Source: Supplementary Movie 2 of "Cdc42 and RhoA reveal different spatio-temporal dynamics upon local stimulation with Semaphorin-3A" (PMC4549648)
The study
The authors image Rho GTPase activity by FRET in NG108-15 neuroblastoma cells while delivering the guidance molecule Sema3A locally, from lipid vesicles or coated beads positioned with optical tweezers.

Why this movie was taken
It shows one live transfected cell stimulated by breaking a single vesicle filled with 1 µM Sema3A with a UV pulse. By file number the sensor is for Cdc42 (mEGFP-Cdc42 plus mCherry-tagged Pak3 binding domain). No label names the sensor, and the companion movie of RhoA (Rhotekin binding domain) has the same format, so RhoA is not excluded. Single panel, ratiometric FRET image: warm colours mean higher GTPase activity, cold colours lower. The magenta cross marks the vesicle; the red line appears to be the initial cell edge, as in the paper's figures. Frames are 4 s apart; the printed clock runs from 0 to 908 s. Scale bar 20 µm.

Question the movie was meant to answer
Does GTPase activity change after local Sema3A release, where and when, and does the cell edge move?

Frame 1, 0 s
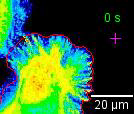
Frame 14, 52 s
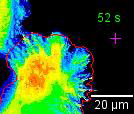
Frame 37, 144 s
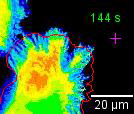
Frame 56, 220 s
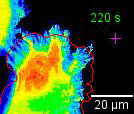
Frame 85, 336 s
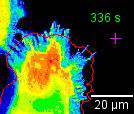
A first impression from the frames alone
A high-ratio island separates inside the exposed lobe, slides back to its base, and the sheet collapses just afterwards. Seen: from about 24-48 s the root of the exposed lobe loses ratio and a small patch remains beyond it. The patch strengthens and becomes compact by about 100-150 s while the clefts narrow the lobe. Between about 180 and 256 s it moves inward by roughly 2-3 µm and merges with the base. The sheet withdraws from between its strands from about 260-280 s. The notes record the patch and the collapse, but not that the patch reaches the base just before sheet loss. Inference: the island could be a local Cdc42-active zone sustaining the sheet, lost when it is carried inward by retrograde flow. It could also be a pocket of thicker cytoplasm squeezed out of a thinning lobe.

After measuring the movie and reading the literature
A bright patch retreats before its sheet thins
In one lobe of one cell exposed to a repellent, a patch of high sensor signal separates, drifts out and then back about 4 micrometres to its base while the thin sheet slowly shrinks, but a neighbouring patch in the same cell also slid inward and its sheet grew instead, so the slide does not by itself foretell sheet loss.

First, what speaks against the finding. The cell offers an internal control: the neighbouring tongue also carries a hot patch that slides inward, from 11.1 to 7.2 um between 88 and 128 s, and joins the body. Its sheet then grows, from 45 to about 72 um2 by 248 s. A slide followed by sheet loss is therefore 1 of 2 patches in one cell. In the RhoA movie, detached patches do not slide at all (0 of 1). The tests that would settle the nature of the patch, donor and acceptor images, a volume marker and a binding-dead sensor, cannot be run here.

What is seen in the exposed lobe is sound. The root loses signal between 0 and 48 s while a distal patch persists and brightens until about 160 s. With the drawn outline masked, the patch returns 3.9 um toward the base between 140 and 240 s, at 2.3 um/min with 0.12 um scatter, and the gap refills by about 256-288 s. Two corrections are needed. The patch first moves outward as the sheet partly regrows. And there is no prompt collapse: the sheet shrinks from about 150-180 s and reaches half only at 324-392 s, fastest near 380-404 s. The patch leads sheet area by 28-40 s, from one smooth cycle.

The cause is untested. I lean slightly to thicker lobe interior, pinched off by clefts and pulled back with the lobe: warm colours mark interior and cold ones thin margin, and thin-edge artefacts are known for this kind of imaging. A retrograde Cdc42 pulse is nearly as likely. Both patches in this cell slide inward, one during protrusion, and the authors report Cdc42 waves with retraction and in the protruding region. That the patch sustains the sheet is poorly supported: a flank lost a third of its sheet with no lasting island.

The paper shows the patch in Fig. 6A and apparently in a rotated view in Fig. 7C, but plots the tongue and describes the exposed side only as losing Cdc42 activity. Figures 2, 4 and S1, opened last, add nothing on it. Early figure time stamps are about twice the movie clock for matching images, though both end near 900 s, so speeds and delays may be wrong by up to two-fold. Searches found no earlier report of such an island. What remains new is a description of one patch in one lobe.

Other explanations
(A) A retrograde pulse of Cdc42 activity, about 40% (raised after). For: 2 of 2 patches in this cell slide inward, the tongue one during protrusion; the paper reports retrograde Cdc42 waves with retraction, and waves between front and back of the protruding region. Against: the lobe patch first moves outward; one slide per patch was tracked; no volume or binding-dead control. (B) The patch sustains the sheet and its loss causes collapse (the finding's inference), about 3%. For: order of events in one lobe. Against: the tongue patch slid in and its sheet grew; the flank lost sheet without a lasting island; half-loss lags merging by one to two and a half minutes. (C) Organelle cluster or actin-rich body carried by retrograde flow, about 5%. For: steady speed. Against: no structural channel; outward phase. (D) Overlay, compression, spliced frames or focus jump, about 2%: uniform frame differences, agreement across thresholds, and the same patch in Figs 6A and 7C.

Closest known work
Nearest: PMC4549648 (source, opened): same cell, falling Cdc42 near the vesicle, retrograde Cdc42 waves with retraction, waves in the protruding tongue. Left as new: only the description of one detached patch in the exposed lobe, its out-and-back path and its timing against sheet area. PMC4766498 (opened at passages): Rho GTPase sensors through induced protrusion and retraction in REF52 fibroblasts; same theme, no detached island in the passages read, no Sema3A. PMC8418531 (opened at passages): thin-edge ratio artefacts, including a dual-chain Cdc42 sensor; supplies the main explanation, no growth-cone lobe. PMC3281045 (opened at passages): growth-cone retraction from persistent myosin contractility with centripetal actin flow; no Cdc42 read-out. PMC4970703 (title and opening only): netrin-1 activates Cdc42; opposite cue. Six searches found no report of such an island; this covers only openly licensed titles and abstracts.

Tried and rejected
Unmasked island tracking was dominated by the red outline (redone in 21); the same happened in Video1 (redone in 35). Reading the merge as the trigger of abrupt collapse was rejected: loss is gradual and fastest much later. Reading an inward slide as a sign of coming sheet loss was tested on the tongue and failed. A fixed ~100 s paper-to-movie offset was considered; a roughly two-fold scale fits the early panels and the Fig. 7C trace better but fails at the end, so it is unresolved. Could not be run: donor/acceptor separation, volume correction, a second Cdc42 cell.

